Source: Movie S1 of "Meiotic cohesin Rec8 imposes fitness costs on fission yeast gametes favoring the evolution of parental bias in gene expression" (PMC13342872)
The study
The authors use the fission yeast Schizosaccharomyces pombe, whose P- and M-type gametes look alike, to ask what each partner contributes to the zygote. Nitrogen removal makes cells differentiate into gametes, pair, fuse, and go through meiosis and spore formation.

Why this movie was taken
To follow three endogenous proteins tagged with sfGFP (green) in homothallic wild-type cells, which produce both gamete types. Row A: Rec8, a meiotic cohesin subunit. Row B: Rep1, a transcription factor. Row C: Ste11, a transcription factor, filmed from immediately after the shift to nitrogen-free medium. Columns: brightfield (gray), sfGFP, cytosolic mTagBFP2 (blue/cyan) made from the M-gamete-specific mam1 promoter; its mixing between partners marks fusion. Row C also has NLS-mCherry (magenta), labelling nuclei. Yellow dashed outlines mark a P and M pair. Faint green dots and strings are background, probably mitochondria. Clocks (hr:min from movie start) run from 00:00 to 10:45 in A and 13:00 in B and C. Scale bars 2 µm.

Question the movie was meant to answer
When, in which cells and where within them does each tagged protein's signal change during sexual reproduction?

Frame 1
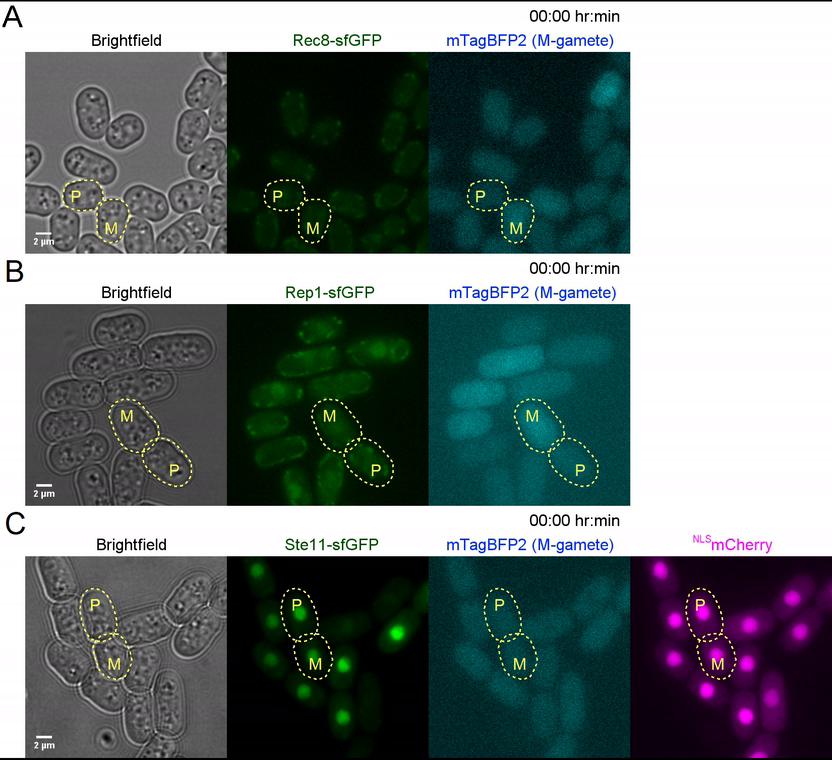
Nitrogen-starved fission yeast stop proliferating and differentiate as haploid P or M gametes. Homothallic cells switch mating type, so one clone supplies both. Partners exchange pheromones, grow toward each other, dissolve the wall between them and fuse, and the zygote normally goes straight into meiosis and makes spores. From other work, Ste11 is the master activator of mating genes, Rep1 promotes transcription for premeiotic S phase, including that of *rec8*, and Rec8 cohesin holds sister chromatids together in meiosis. The movie asks whether each protein appears before or after fusion, and in one partner or both.

All three marked pairs are still unfused. In rows A and B the M cell holds clearly more mTagBFP2 than its P neighbour, so the *mam1* promoter is active and the cytoplasms are separate. Rec8 shows at most a faint spot in P, hard to tell from background dots. Rep1 is at most faint and diffuse in the marked pair, but another mTagBFP2-poor cell, presumably P, already has weak nuclear Rep1 while its mTagBFP2-rich neighbour does not. In row C mTagBFP2 is barely above background, so M identity is not yet readable from it, but Ste11 already overlaps NLS-mCherry in the nuclei of both future partners. Its level varies widely: it is most intense in a cell at the field edge and nearly absent in others, probably reflecting uneven responses to starvation or cell-cycle position.

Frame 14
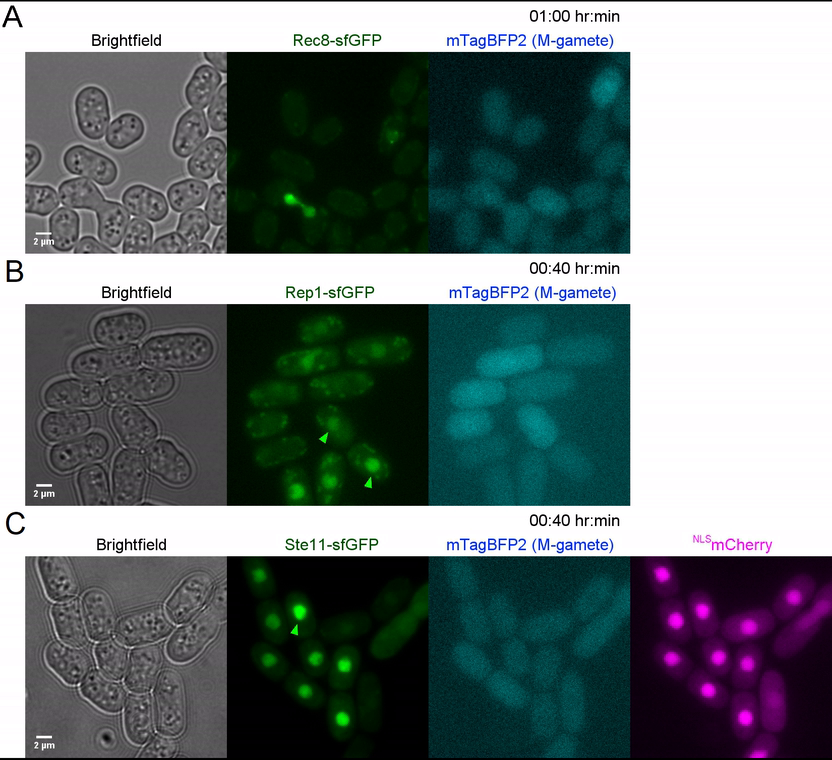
P gametes are running ahead of M partners in switching on sexual and meiotic factors, beginning before fusion. Ste11 strengthens in the P nucleus within the first 20 minutes, while the M nucleus stays dimmer. Rep1 accumulates in the P nucleus from about 00:20 and only faintly in M by 00:40. mTagBFP2 is still confined to M in that pair, so the cytoplasms are separate and M's weak Rep1 is probably its own.

Rec8 follows the same order, with fusion falling between the partners. A clear focus is in P by 00:15, while mTagBFP2 is still in M. By 00:30 mTagBFP2 is nearly even and a continuous neck is opening between the cells, and only at 00:45 does M's nucleus gain Rec8. That signal could be P-derived protein arriving through the shared cytoplasm, or M's own late product. By 01:00 a thin Rec8 thread joins a stronger P-side and a weaker M-side focus, probably nuclei being drawn together for karyogamy.

At the edge of row C, one pair is already fusing. Its Ste11-bright nuclei meet at 00:10–00:20, and by 00:30 Ste11 has spread into the cytoplasm while NLS-mCherry still marks the joining nuclei, so Ste11 is probably exported or kept out selectively.

The shared P bias fits Ste11 inducing *rep1* (PMC2246291) and Rep1 promoting *rec8*, but separate pairs cannot prove that chain.

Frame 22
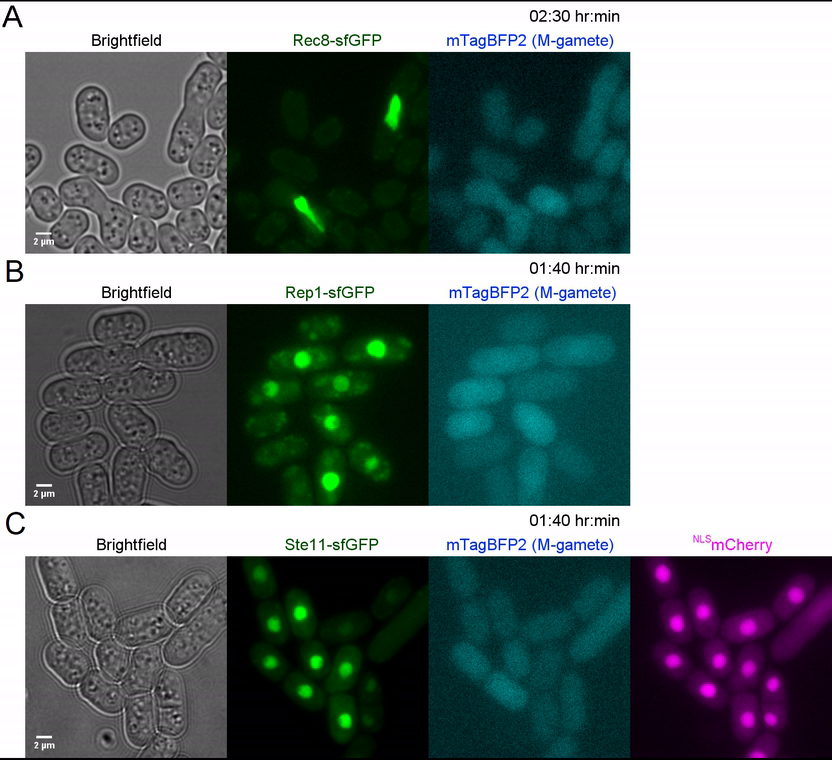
Karyogamy and probably horsetail movement now follow in row A. The two Rec8 foci merge by about 01:15, supporting the earlier reading, and the nucleus brightens and repeatedly stretches into a tapered streak. In other work, dynein pulls telomere-clustered chromosomes this way to align homologs. A second pair repeats the order: Rec8 is in P from about 00:45 while mTagBFP2 is still in M, then in M's nucleus at 01:15 just as mTagBFP2 mixes, before the nuclei unite.

Rep1's P lead is transient. In the marked pair, Rep1 falls in P from about 00:50 and rises in M until M is brighter at 01:40, while mTagBFP2 stays in M. M therefore probably makes its own Rep1, and P may be degrading or no longer making it. The longest pair does likewise: its P cell held weak nuclear Rep1 from the start, but M, which began at about 00:40, overtakes it by 00:50, and both are bright when mTagBFP2 mixes at 01:30–01:40. P starts first in these pairs, but M catches up before fusion.

Ste11 remains nuclear in both marked cells, with the P–M gap narrowing. A neighbour finishing mitosis yields two daughters with little Ste11, consistent with Ste11 accumulating in G1.

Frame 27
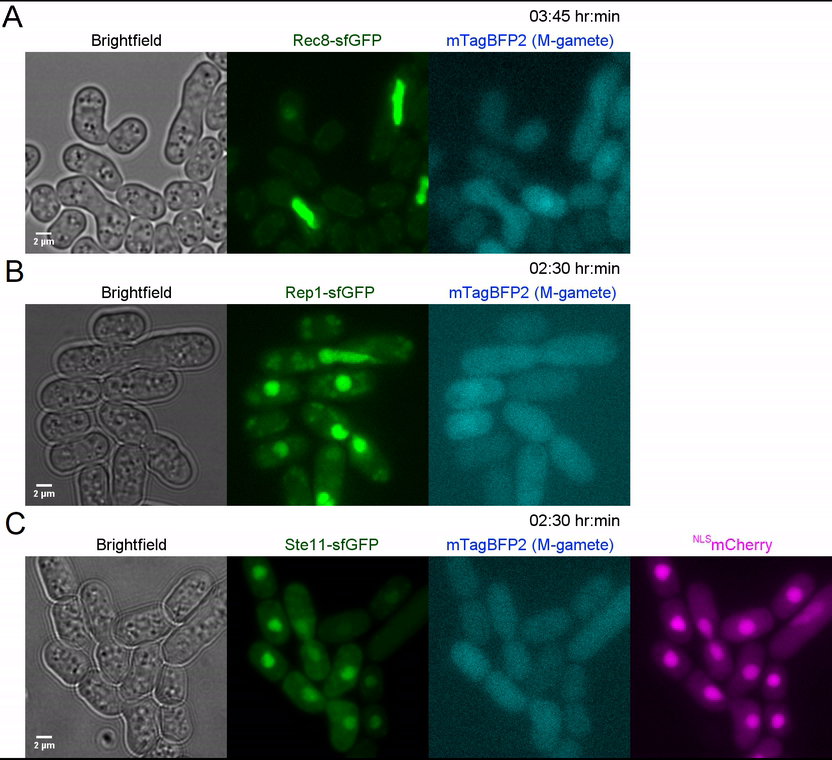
Fusion again withdraws Ste11 from nuclei while leaving Rep1 and Rec8 nuclear. In the marked row C pair and in the pair below it, mTagBFP2 spreads from M into its partner by about 02:10–02:20, and by 02:30 Ste11 is dimmer in the nuclei and more cytoplasmic as the nuclei taper toward each other. NLS-mCherry stays concentrated in these nuclei, as in the edge pair that fused first, so general leakage is unlikely. Export or blocked import of Ste11 probably ends the mating program. The recently divided daughters gain weak nuclear Ste11.

In row B, the pair in which Rep1 had fallen in P fuses around 01:50. P's nucleus then regains Rep1, perhaps M-made protein or renewed synthesis, and both nuclei move to the junction. Another zygote completes karyogamy by about 02:20 and stretches its nucleus into a horsetail-like streak.

In row A, Rec8 stays on the stretching, recoiling zygotic nuclei. It also emerges faintly in a bending, mTagBFP2-poor, presumably P cell.

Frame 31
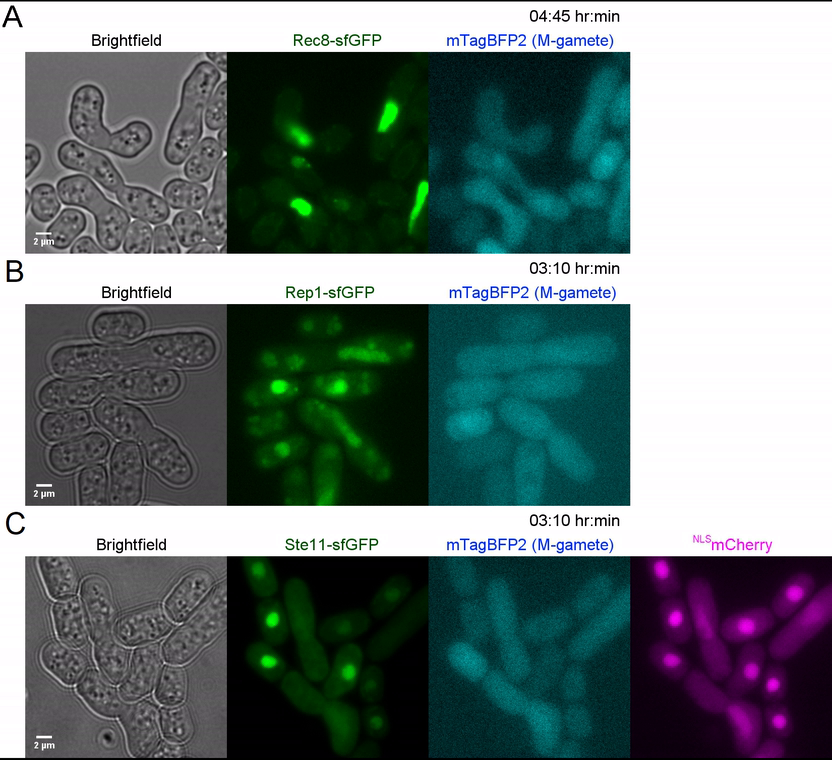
Fusion again sets the pace in each row, and Rec8 repeats its P-first order in two more pairs. The bending P cell brightens first, from about 03:30. After mTagBFP2 evens out around 04:00–04:15, a weak Rec8 focus appears in M at 04:15, and by 04:30 the nuclei have joined into one stretched streak. In a second pair, Rec8 shows in P at 04:30 while mTagBFP2 remains mostly in M, then in M at 04:45 as mTagBFP2 spreads. M's delayed signal fits arrival through the fused cytoplasm, though new synthesis is possible.

Rep1 differs: a third pair holds it in both nuclei before fusing around 02:50. The marked zygote completes karyogamy and becomes horsetail-like, and Rep1 dims there and in the older horsetail zygote, suggesting degradation or reduced synthesis once meiosis is underway.

Ste11 loses its nuclear enrichment in both newly fused zygotes but stays nuclear in unfused neighbours. NLS-mCherry also weakens as zygotic nuclei fuse and elongate, yet it still outlines them after Ste11 has nearly evened out. Some nuclear retention may be lost at this stage, but Ste11 is withdrawn further than a passive NLS cargo.

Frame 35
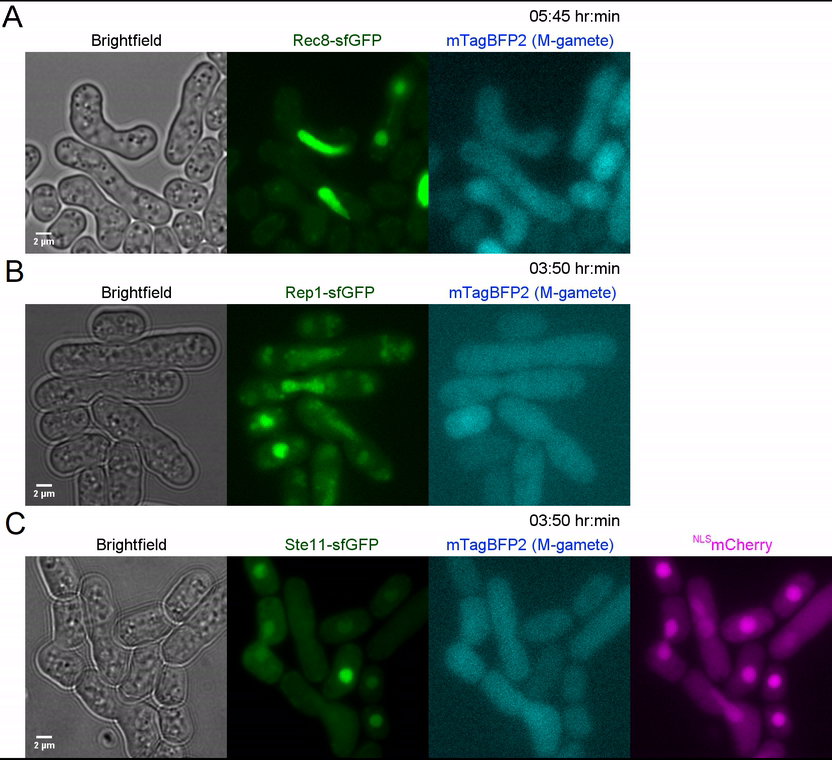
Two older row A zygotes have now gone through anaphase I and sharply lose Rec8. In one, the single Rec8-bright nucleus becomes two separated foci by 05:15, reduced to weak dots by 05:30; in the other, it rounds up, then splits into two dimmer masses joined by a thread at 05:45. From other work, separase cleaves arm Rec8 at anaphase I so homologs can part, leaving one centromeric Rec8 focus per daughter nucleus until meiosis II (PMC8061692); the weak dots at 05:30 may be that spared pool. The newly fused P-first pair completes karyogamy by 05:15, and its merged nucleus brightens and stretches.

Rep1 again leads in a presumed P cell, visible by about 02:00, then appears in its M partner from about 03:30 while mTagBFP2 remains confined to M, strengthening the case for M's own synthesis. The third pair's nuclei begin joining.

In row C, mTagBFP2 evens out in another pair by 03:30, and nuclear Ste11 falls over the next 20 minutes while NLS-mCherry still marks both nuclei, another case of Ste11-selective withdrawal after fusion. In the edge zygote, the single elongated NLS-mCherry nucleus is replaced by a weak mass at the visible end from 03:40, probably one product of the first division.

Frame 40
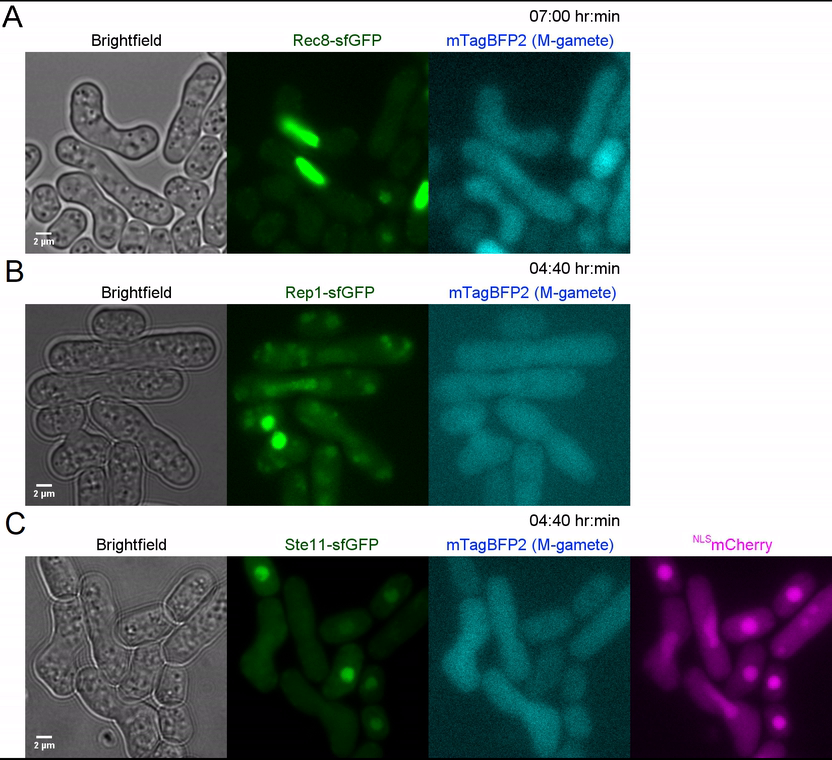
Fusion leaves Rep1 nuclear, and its loss comes later, after karyogamy. In the P-first Rep1 pair, mTagBFP2 starts to mix by 04:00 and is even by 04:10. Both nuclei then hold bright Rep1, become similarly intense and nearly meet by 04:40. M had Rep1 before mixing, so P-derived protein cannot explain its start, though shared cytoplasm may help equalise it. The third pair completes karyogamy around 04:00, then its nucleus stretches and Rep1 dims, though a streak remains.

Ste11 withdraws earlier: the left-hand pair loses its nuclear Ste11 peak by about 04:10, while NLS-mCherry still marks its converging nuclei. A central unfused, mTagBFP2-poor cell dips in nuclear Ste11 at 04:00 and partly recovers by 04:40, so its level fluctuates. In the edge zygote, NLS-mCherry becomes uniform at 04:20, then gathers into several small nuclei from 04:30. This fits the brief mixing of nuclear and cytoplasmic proteins known at anaphase II (PMC4735346), followed by restored import.

Two row A zygotes keep intense Rec8 on elongated nuclei, consistent with prolonged meiotic prophase. The dividing one keeps two weak dots at its ends until about 06:15, probably centromeric Rec8, then none. In a new pair, weak nuclear Rec8 appears in both partners at 06:45 while mTagBFP2 is still confined to the upper, M cell, so here M is not behind and probably makes its own Rec8.

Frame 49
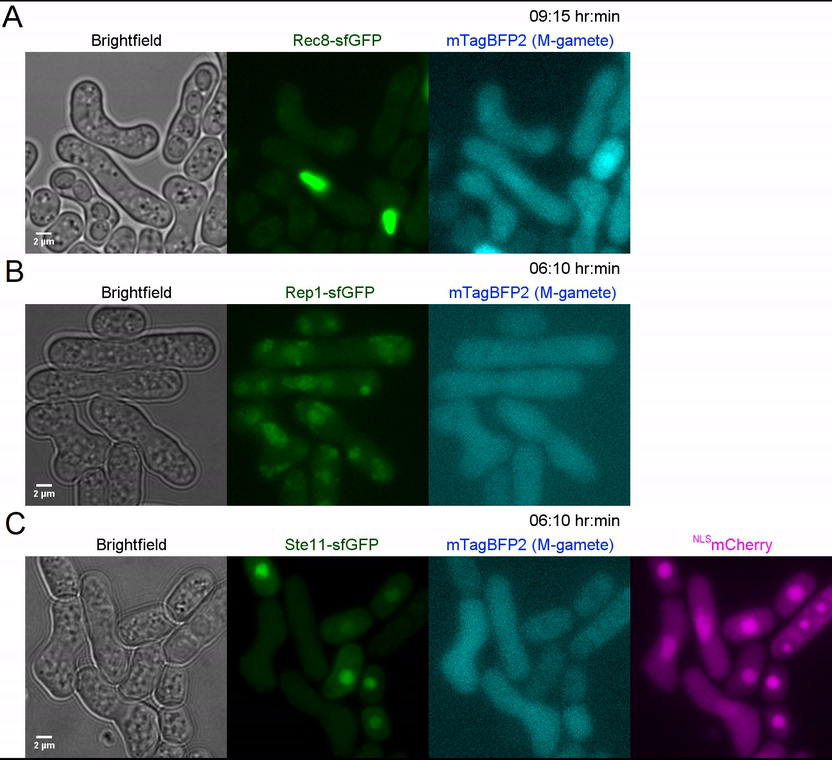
Successive zygotes leave the fusion program for meiosis, and the oldest are making spores. In row A, two zygotes that had already lost Rec8 now contain rounded spores. The bent zygote stops stretching its nucleus and compacts it by 08:15; the nucleus looks two-lobed at 08:45, is single again at 09:00, and at 09:15 Rec8 has collapsed to weak spots near opposite ends, consistent with metaphase I and then anaphase I cleavage. Its neighbour keeps an intense, moving nucleus. The newest pair, which gained Rec8 in both nuclei before mixing, carries a brighter M and a weaker P focus at 07:15, then one intense nucleus by 07:45, so karyogamy precedes most Rec8 accumulation.

Rep1 repeats its post-karyogamy loss: the P-first pair's nuclei merge around 05:00–05:10, then the signal drops steeply over the next hour and approaches background by 06:10. Degradation with halted synthesis is likely.

In row C, the edge zygote's NLS-mCherry sharpens by about 05:00 into separate bright nuclei without Ste11, so meiosis proceeds without nuclear Ste11. The central unfused, mTagBFP2-poor cell keeps strong, fluctuating nuclear Ste11, while the two cells born from the earlier mitosis slowly gain it. mTagBFP2 now rises in only one of these sisters, so they probably differ in mating type.

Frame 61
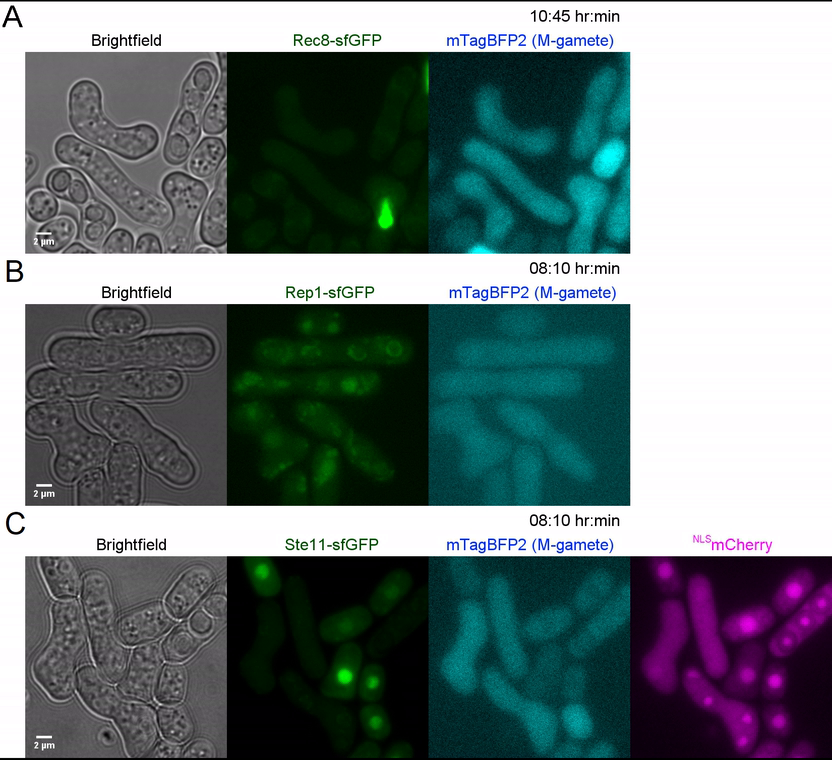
The zygotes are passing from meiotic divisions to spore formation, and each mating or meiotic factor stays off once withdrawn. In row A, the long zygote still has Rec8 on a single nucleus at 09:45, but from 10:00 to 10:30 only two weak foci at its opposite ends, then background at 10:45. This fits arm cohesin cleavage at anaphase I and later loss of the centromeric pool (PMC8061692). The newest zygote keeps intense Rec8 on a tapering nucleus when row A ends at 10:45, so it is probably still in prophase.

Rep1 does not return to a distinct nuclear peak in the older zygotes. The ring-like structures in the longest one from about 07:10 may be mitochondria wrapping nuclei or forming spores, rather than Rep1.

In row C, the lower zygote runs through both divisions: NLS-mCherry shows two masses at opposite ends at 06:40–07:00, disperses by 07:20, then marks four nuclei from 07:30, without nuclear Ste11. Dispersal between the two-nucleus and four-nucleus stages fits the nuclear leakiness known at anaphase II, and import then resumes while Ste11 stays excluded or degraded. The straight zygote shows two masses at 07:40–07:50 and disperses by 08:00; the bent one begins to form two at 08:10. The edge zygote now contains rounded spores. Among unfused cells, the central one peaks in nuclear Ste11 at about 07:30 and the two sisters keep it.

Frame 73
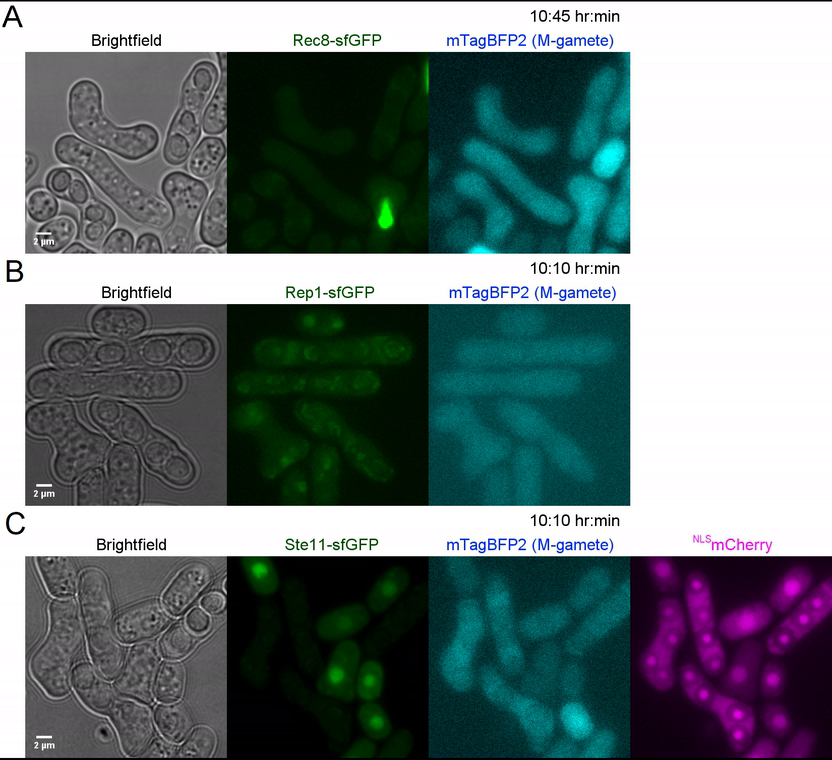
Most zygotes are completing meiosis or packaging its products into spores. Two row B zygotes now each contain four rounded spores, including the longest, whose spores support the earlier reading that its rings were mitochondria around nuclei or forming spores. In the middle zygote, several nucleus-sized patches brighten around 08:10–08:40 and fade by about 09:00; they may be mitochondria gathered around dividing nuclei, and no strong nuclear Rep1 peak returns.

In row C, the two remaining zygotes repeat the sequence seen in the lower one. The straight zygote regains NLS-mCherry in nuclei from 08:30 and shows four by about 09:10. The bent one shows two masses at 08:20, looks uniform from about 08:40 to 09:00, and gains four from 09:10–09:20. Transient nuclear leakiness at anaphase II explains this well. Ste11 does not return to these nuclei, so restored import of an NLS cargo is not enough; export or degradation of Ste11 probably persists.

The central unfused, mTagBFP2-poor cell loses much of its nuclear Ste11, and its NLS-mCherry weakens only slightly, so nuclear Ste11 can fall without fusion. Meanwhile the two sisters, still unfused and now strongly different in mTagBFP2, raise nuclear Ste11 together to a peak at about 09:20 and lose much of it together by 09:40. Such in-step change suggests mutual pheromone signalling, though a common cue is possible. Row A remains stopped at 10:45.

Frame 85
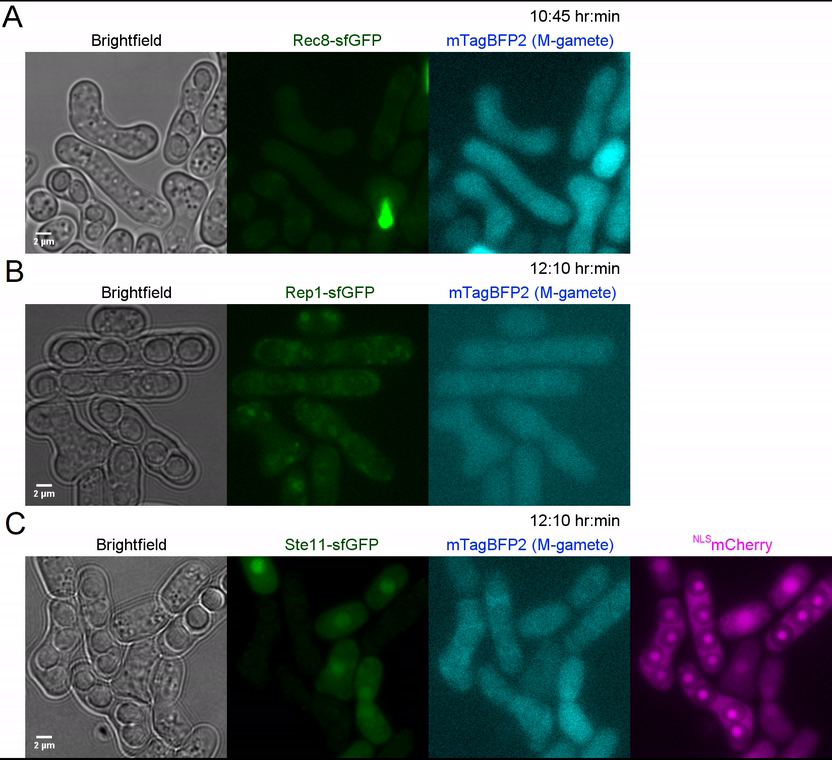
A late row C pair sends Ste11 back into its nuclei before fusing, then loses it soon after. These are the sisters born from the mitosis near the start, so mating-type switching has probably given one lineage both gamete types. Between 10:10 and 10:30, Ste11 shifts from a broad cytoplasmic and nuclear distribution to an intense nuclear focus in both, a second joint rise after the one at 09:20. mTagBFP2 still fills only the M cell, so neither gained Ste11 through mixing. Mutual pheromone signalling probably drives this, since in other work the pheromone MAPK pathway activates Ste11. mTagBFP2 enters P by 11:30, about an hour after the second rise. By 11:50 Ste11 is spreading into the cytoplasm and remains only in the nuclei meeting at the junction; by 12:10 it is mostly diffuse. NLS-mCherry is weak here, so it cannot firmly separate Ste11 export from wider nuclear leakage.

The central unfused cell beside them briefly regains some nuclear Ste11 at 10:20, then drops to a low level from 10:30, ending a decline that began hours earlier, perhaps because it has no free partner left.

Row B's middle zygote and three row C zygotes now contain rounded spores; in row C, NLS-mCherry marks a nucleus in each clearly resolved spore, without nuclear Ste11.

